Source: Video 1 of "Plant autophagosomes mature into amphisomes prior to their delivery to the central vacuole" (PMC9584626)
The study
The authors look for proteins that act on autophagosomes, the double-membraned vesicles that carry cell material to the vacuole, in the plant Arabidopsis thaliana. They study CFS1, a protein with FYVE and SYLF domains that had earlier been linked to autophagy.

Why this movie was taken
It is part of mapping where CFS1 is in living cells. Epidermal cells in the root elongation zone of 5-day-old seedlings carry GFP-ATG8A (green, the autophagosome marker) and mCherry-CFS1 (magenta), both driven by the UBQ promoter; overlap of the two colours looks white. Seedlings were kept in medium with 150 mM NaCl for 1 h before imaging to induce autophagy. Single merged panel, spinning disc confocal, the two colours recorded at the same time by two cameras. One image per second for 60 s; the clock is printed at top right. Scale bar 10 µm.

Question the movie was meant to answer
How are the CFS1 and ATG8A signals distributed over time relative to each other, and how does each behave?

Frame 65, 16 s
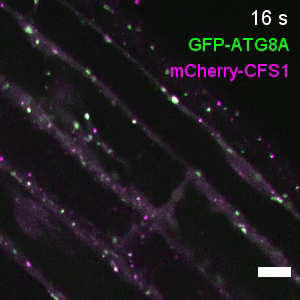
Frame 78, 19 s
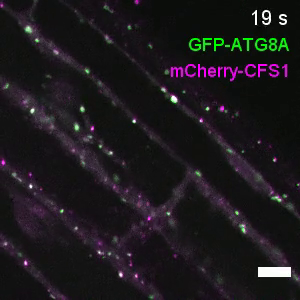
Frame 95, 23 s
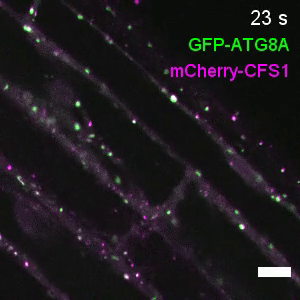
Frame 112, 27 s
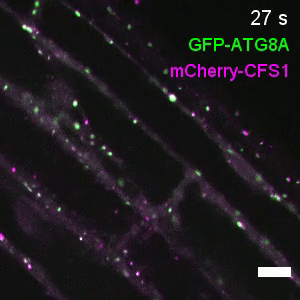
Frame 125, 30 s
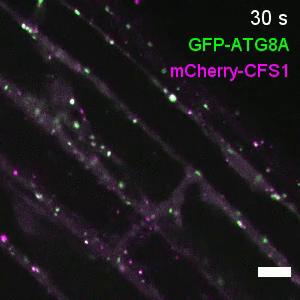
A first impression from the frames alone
One body appears first as a broad, dim ATG8A signal and only later becomes a bright double-positive autophagosome. Frames: a faint, wide ATG8A-dominated body appears around 16-18 s and creeps along almost in place. It brightens and tightens at 30-33 s while still ATG8A-rich, then looks increasingly CFS1-positive and stays strongly double-positive to 60 s. The notes describe the resting autophagosome here but not this history. Inference: ATG8A may load before CFS1, with CFS1 recruited late onto a maturing or newly closed autophagosome. This is the movie's best candidate for a recruitment order, which the summary left unresolved. Main alternative: the body rises into focus and the two cameras have slightly different focal planes, so GFP appears first. Its early width fits defocus.

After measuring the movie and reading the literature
Dim body rising into focus, not late CFS1
One autophagosome that seems to show ATG8A first and CFS1 later carries both signals from its first visible seconds and mostly comes into focus, with an unexplained modest gain of CFS1 relative to ATG8A near the end.

The claim is that one autophagosome shows ATG8A first and CFS1 later. It rests on 1 body in 1 movie. Depth was never recorded, no bead calibration was found and the bright phase is clipped, so the decisive tests cannot be run.

What is seen: the body appears at about 15 s as a wide, dim disc, tightens, and is a bright double-positive dot from 33 s. Looked at separately, the CFS1 channel shows the disc from the first seconds, fitted at 16±1 at 15 s and 51±2 at 20 s. In the unclipped seconds the two signals rise together: correlation 0.97, best lag zero, and CFS1 reaches 10-30% of its 31 s level one to two seconds before ATG8A does. An ATG8A lead is therefore not supported, although some bleed-through or cytosolic glow in the early CFS1 signal cannot be excluded.

Most of the rest behaves like focus. Brightness and width move oppositely in both colours, with a widening and dimming at 25-29 s that then reverses. Between 21 and 30 s summed ATG8A stays at 2500-3400. The same brightness-width link holds in 55 of 74 tracks whose width varies. That the cause is axial motion is inferred.

Several measurements do not fit a pure focus account. Summed signal rises overall, 1187 to 4272 for ATG8A and 622 to 3046 for CFS1. The ratio differs at equal width (0.55 against 0.44). The neighbours in the patch did not dip together. And the CFS1:ATG8A ratio rises from 0.55 at 30-32 s to 0.73 by 36 s, after width has levelled; simulated clipping gives only 0.05-0.09 of that. Over 10 s windows none of 50 comparators matched the rise, over 5 s windows 12 of 124 did, and the long window was chosen after the trace was seen. The cause of this rise is untested.

It gives no general order. Twenty-two bodies that brightened while narrowing changed ratio by a median of 0.01. A camera focus offset is neither shown nor excluded: of 64 tracks, 12 go one way and 15 the other.

The paper shows this pair as stills (Figs 2E, S1, S3C) and cites the movie only for co-movement. Its gold labelling suggests early CFS1 recruitment. The nearest design found, for CaLB1, used 36 autophagosomes. Verdict: mainly a focus effect; low interest.

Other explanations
1. CFS1 first arrives late on an ATG8A-only body (about 3%). Against: CFS1 seen at 15-20 s and zero lag. Bleed-through or out-of-focus cytosol could fake some of the early signal: the lowest track ratio in Video 1 is 0.40 of 125 tracks, so no CFS1-free green body serves as control; not fully excluded.
2. CFS1 already present, then tops up at 30-36 s (about 10%). For: rise after width levels; 0 of 50 comparator tracks match it over 10 s windows, 2 of 76 over 8 s. Against: 12 of 124 match it over 5 s windows; long windows were chosen after seeing the trace; clipped pixels; entering bodies show no common direction (median 0.01, n=22; individual values -0.99 to +0.52).
3. Focal offset between the two cameras explains the colour (about 30% as main cause of the colour change). For: two cameras, one plane; body C stays wide and green. Against: within-track width-ratio correlation median 0.11, 12 negative and 15 positive of 64; body B becomes less green as it blurs; unequal ratios at equal width. Above and below focus would have opposite signs, so the pooled test is weak.
4. Green clipping turns the body white (contributor only): simulated gain 0.05-0.09.
5. Docking or fusion of a CFS1-rich punctum (about 5%). No arriving dot seen; centre offset stays near the general offset (+0.19,-0.15 px).

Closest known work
Nearest on the question: PMC9584626 (source, opened). Same line; infers early recruitment from gold label and gives no live order. What is left as new here is only an unproved ratio rise in one body.
Nearest in design: PMC11187125 (CaLB1, opened at passages). Time-lapse analysis of 36 autophagosomes with CaLB1-GFP and mRFP-ATG8a under NaCl; I could not retrieve the result itself. Different protein, many bodies.
PMC10063618 (FREE1, opened at passages): AIM-dependent recruitment of a FYVE/ESCRT protein to autophagosomes for closure; no comparable trace in the passages.
PMC5561093 (CFS1 2017, opened at passages): CFS1 in autophagosome turnover; no live CFS1/ATG8 order in the passages.

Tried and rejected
A check gave no output and was replaced. 'Blurred means green' as a movie-wide rule: rejected; median log2 ratio from narrow to wide 0.12, 0.00, -0.01, -0.03, 0.04. A dip of the whole patch at 26-28 s: not found, 5 patch tracks median 0.99, so the dip belongs to this body or its strand and no shared stage motion supports the focus reading. The target's largest 5 s ratio change is a fall (log2 -0.54), opposite to the claim. The 'signed up' count in a check is meaningless and was replaced by a check. Tracker rows before 15 s in a check sat on other objects and were dropped. V2 was split into 73 images in checks, whereas a better threshold gives 61, so its numbers are approximate; they were not rerun.

